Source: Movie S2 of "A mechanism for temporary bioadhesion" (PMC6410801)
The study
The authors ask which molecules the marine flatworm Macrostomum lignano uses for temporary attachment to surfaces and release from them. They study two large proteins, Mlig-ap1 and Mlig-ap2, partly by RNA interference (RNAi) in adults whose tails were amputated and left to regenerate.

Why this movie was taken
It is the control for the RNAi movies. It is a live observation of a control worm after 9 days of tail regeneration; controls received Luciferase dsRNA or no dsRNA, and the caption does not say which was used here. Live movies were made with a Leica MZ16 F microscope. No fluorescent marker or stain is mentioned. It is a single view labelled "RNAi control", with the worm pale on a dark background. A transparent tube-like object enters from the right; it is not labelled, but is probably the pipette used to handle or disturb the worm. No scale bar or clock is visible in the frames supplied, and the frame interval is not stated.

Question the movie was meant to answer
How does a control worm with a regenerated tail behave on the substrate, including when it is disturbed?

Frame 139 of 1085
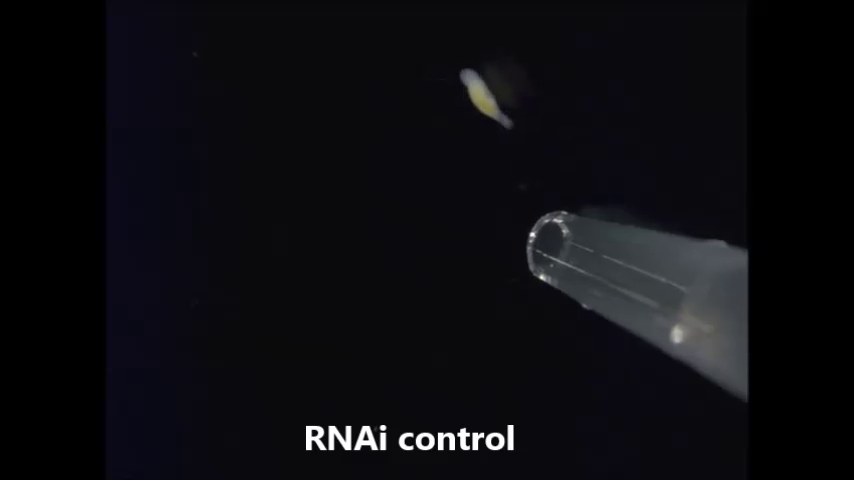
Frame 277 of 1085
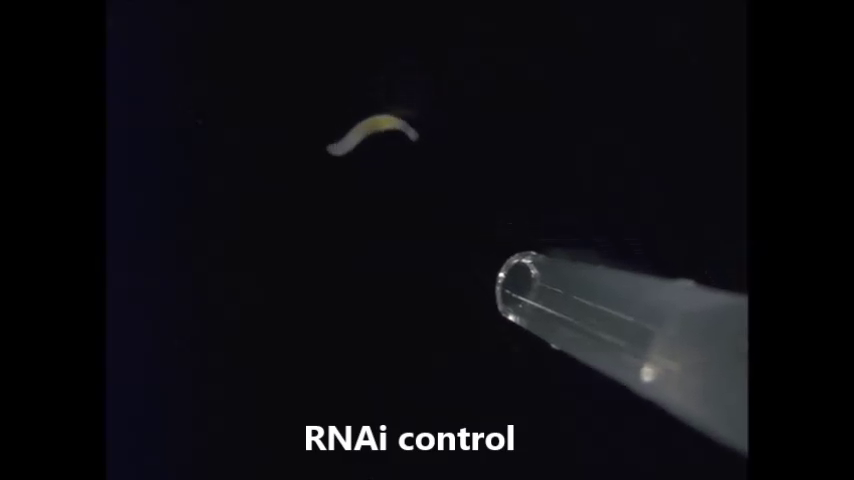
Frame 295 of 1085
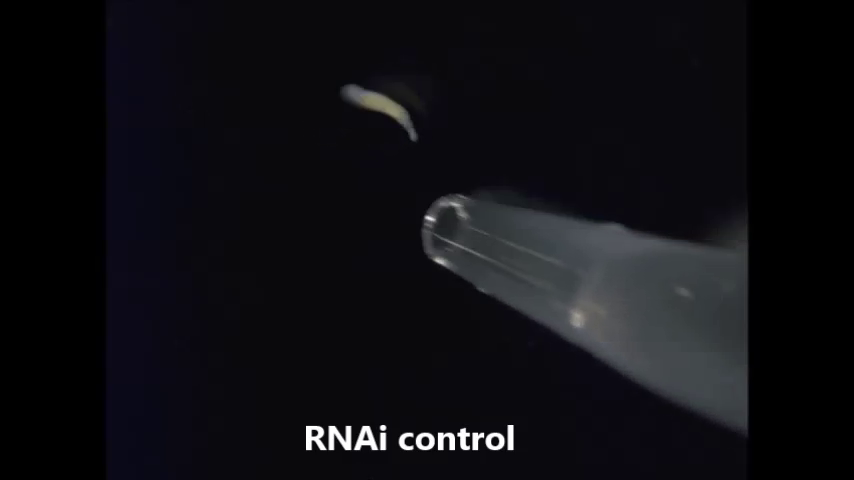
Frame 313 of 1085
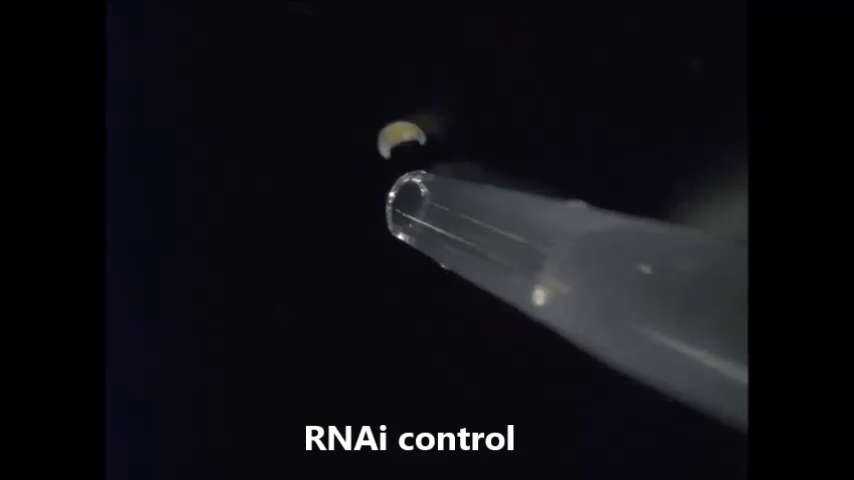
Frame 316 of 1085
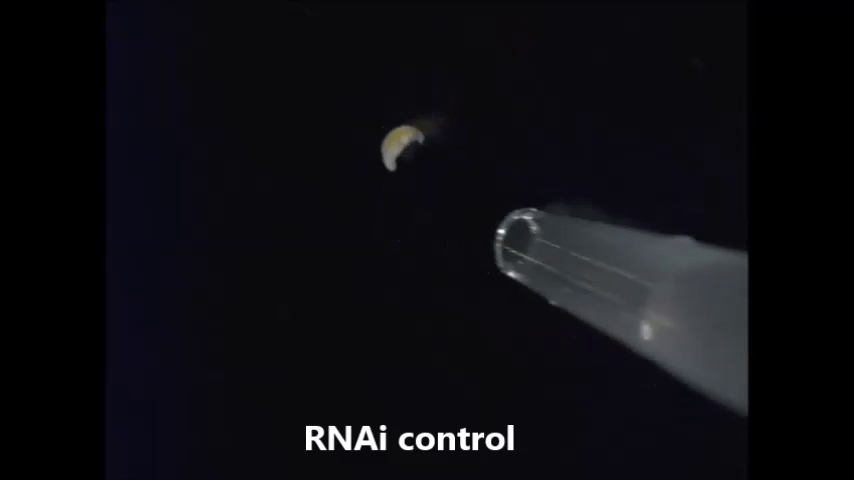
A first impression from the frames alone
Tail release seems timed to the quiet part of a repeated pulse cycle, then stops. Seen in frames and notes: abrupt swings at about 124, 185, 243 and 293. The three tail advances begin at about 155, 217 and 267, roughly 20-30 frames after the preceding swing, and go away from the pipette. Later swings near 348, 398, 450 and 496 leave similar gaps of about 45-55 frames, yet the tail stays within about a tenth of a body length of one place to 659. So lack of time between pulses does not simply explain why stepping stops. Inference: a pull may impose a short refractory hold before voluntary release, and the close pulse at 292 or the accumulated pulses may have extended it. This would make release a decision that depends on recent mechanical history, opposite to habituation. One animal, three steps, and pipette distance also changes, so confidence is low to moderate.

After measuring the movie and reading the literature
A jolted flatworm steps thrice, then stays put
One flatworm, jolted again and again beside a pipette, let go with its tail and moved on in each of the first three pauses, then kept its tail on about the same spot through seven further pauses, for a reason this movie cannot settle.

A flatworm that glues itself down by the tail must choose when to let go. The cause of what follows is untested: only one worm is seen, the pulses are uncalibrated, and no opened movie has a second adhering, pulsed worm or an undisturbed baseline.

In this control movie a worm is jolted about every 50 frames beside a pipette. The first reader saw three tail advances, then none, and proposed that a pull imposes a refractory hold. The dish drifts, so I subtracted the motion of specks on it. Three advances survive: 157 to 183-187, 229 to 239-241, and 267 to 283-285, about 57, 30 and 31 px for a worm about 105 px long, up and left, away from the pipette. Two specks agree for the first two; the third rests on one. From 287 to 659 the tail stays near one spot, median scatter 2.6 px, apart from an 11-13 px shift at swing 294 that reverses. So 3 of 3 early pauses and 0 of 7 later ones contain a step. Lack of time is not the reason: later gaps of 46-55 frames exceed the longest early latency, 44.

The timing claim is weaker. Latencies are 32, 44 and 24 frames, with phases no different from random (p = 0.25). The first hold began before the first jolt, and the first step was still under way when the second struck. The tail moved about 20 px and was parked again within a few frames. This fits flow evoking attachment, which others already use to make polyclads stick.

Posture also changes. After each jolt the worm shortens and a faint glow appears beside it, which I infer marks a raised body. Frames are flat and extended for 73-100% of the steps and 7% of 296-659. A raised, contracted worm may be unable to glide, my preferred account at 0.45. But a rerun over six cut-offs counts against a strict rule: step 1 began without a flat spell, and pause 549-595 had one of 14-22 frames without release. Cause may also run the other way.

Chance remains open. The paper reports 10.5 attachments per minute for controls and release of all worms within 30 s; at an assumed 25-30 frames per second the final hold is 12-15 s. The source text, Figs 3 and 5 and the supplement passages read do not describe hold times under pulses.

The steps and long hold are real in this worm. A memory of recent pulls is possible, not shown. The test is calibrated pulses to many worms with body height filmed from the side.

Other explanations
1. Refractory or history-dependent hold, lengthened by accumulated or close pulses (first reader), about 0.25. For: the stop follows the closest pipette approach (292-313); short quiet time is excluded as the reason, since all 7 later gaps (46-55 frames) exceed the longest early latency (44); the flat spell at 577-593 passes without release. Against: hold 1 began before any swing; latencies vary nearly twofold; phase p = 0.25; posture changes at the same time.
2. Chance long hold, about 0.2. The paper gives 10.5 attachments/min for controls and release of all worms in sea water within 30 s. Frame rate is not stated; if 25-30 frames/s, 374 frames is 12-15 s and an exponential model gives p = 0.07-0.11. Against: this worm's first three holds were at most about 60 frames.
3. Early steps are passive drag or slip, about 0.05. Against: at swings 125 and 243 the tail shifted 6 px or less, and steps 2 and 3 run smoothly between swings with the head leading. For: the last ~20 px of step 1 coincide with swing 185. Flow from refilling the pipette cannot be seen.
4. Pipette distance or pulse strength, about 0.05. Tail-pipette distance before swings was 125-178 px early (294 included) and 110-171 px late, overlapping. Pulse strength is unknown.
5. Drift artefact: rejected for steps 1 and 2 with two specks; step 3 rests on one speck.

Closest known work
Nearest: PMC9229212 (opened by keyword; polyclad Theama mediterranea): medium moved discontinuously by pipetting 'to induce the animals to attach themselves'. Same: pulsed flow evokes attachment. Differs: species; no hold or release timing.
PMC6410801 (opened; source): same species and movie; disturbance does not exhaust attachment; release within 30 s is normal. Differs: no release timing after pulses.
PMC6745481 (opened by keyword; Minona ileanae): adhesion scored by pipetted flow or shaking; no timing.
PMC4016567 (opened by keyword): M. lignano controls hold up to 8.2 times/min; adhesion said to withstand water flow; no release timing.
PMC7053086, PMC8621496 (opened by keyword): general adhesion and attachments/min only.
PMC3708932 (barnacle cyprids): seen in search, not opened.
What is left as new: only one worm's sequence of three steps followed by a hold of at least 374 frames under repeated jolts.

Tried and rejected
Raw image coordinates: misleading, step 3 nearly vanishes under drift. Phase-locking of release to the swing cycle: no support (p = 0.25, n = 3). Pipette distance as sole cause: ranges overlap. Flat posture as a necessary or sufficient trigger: fails for step 1 and for 549-595 over six cut-offs. Shots from 661 on: cuts, changed magnification and pipette contact; viewed, not tracked. Undisturbed baseline for hold length: not available.

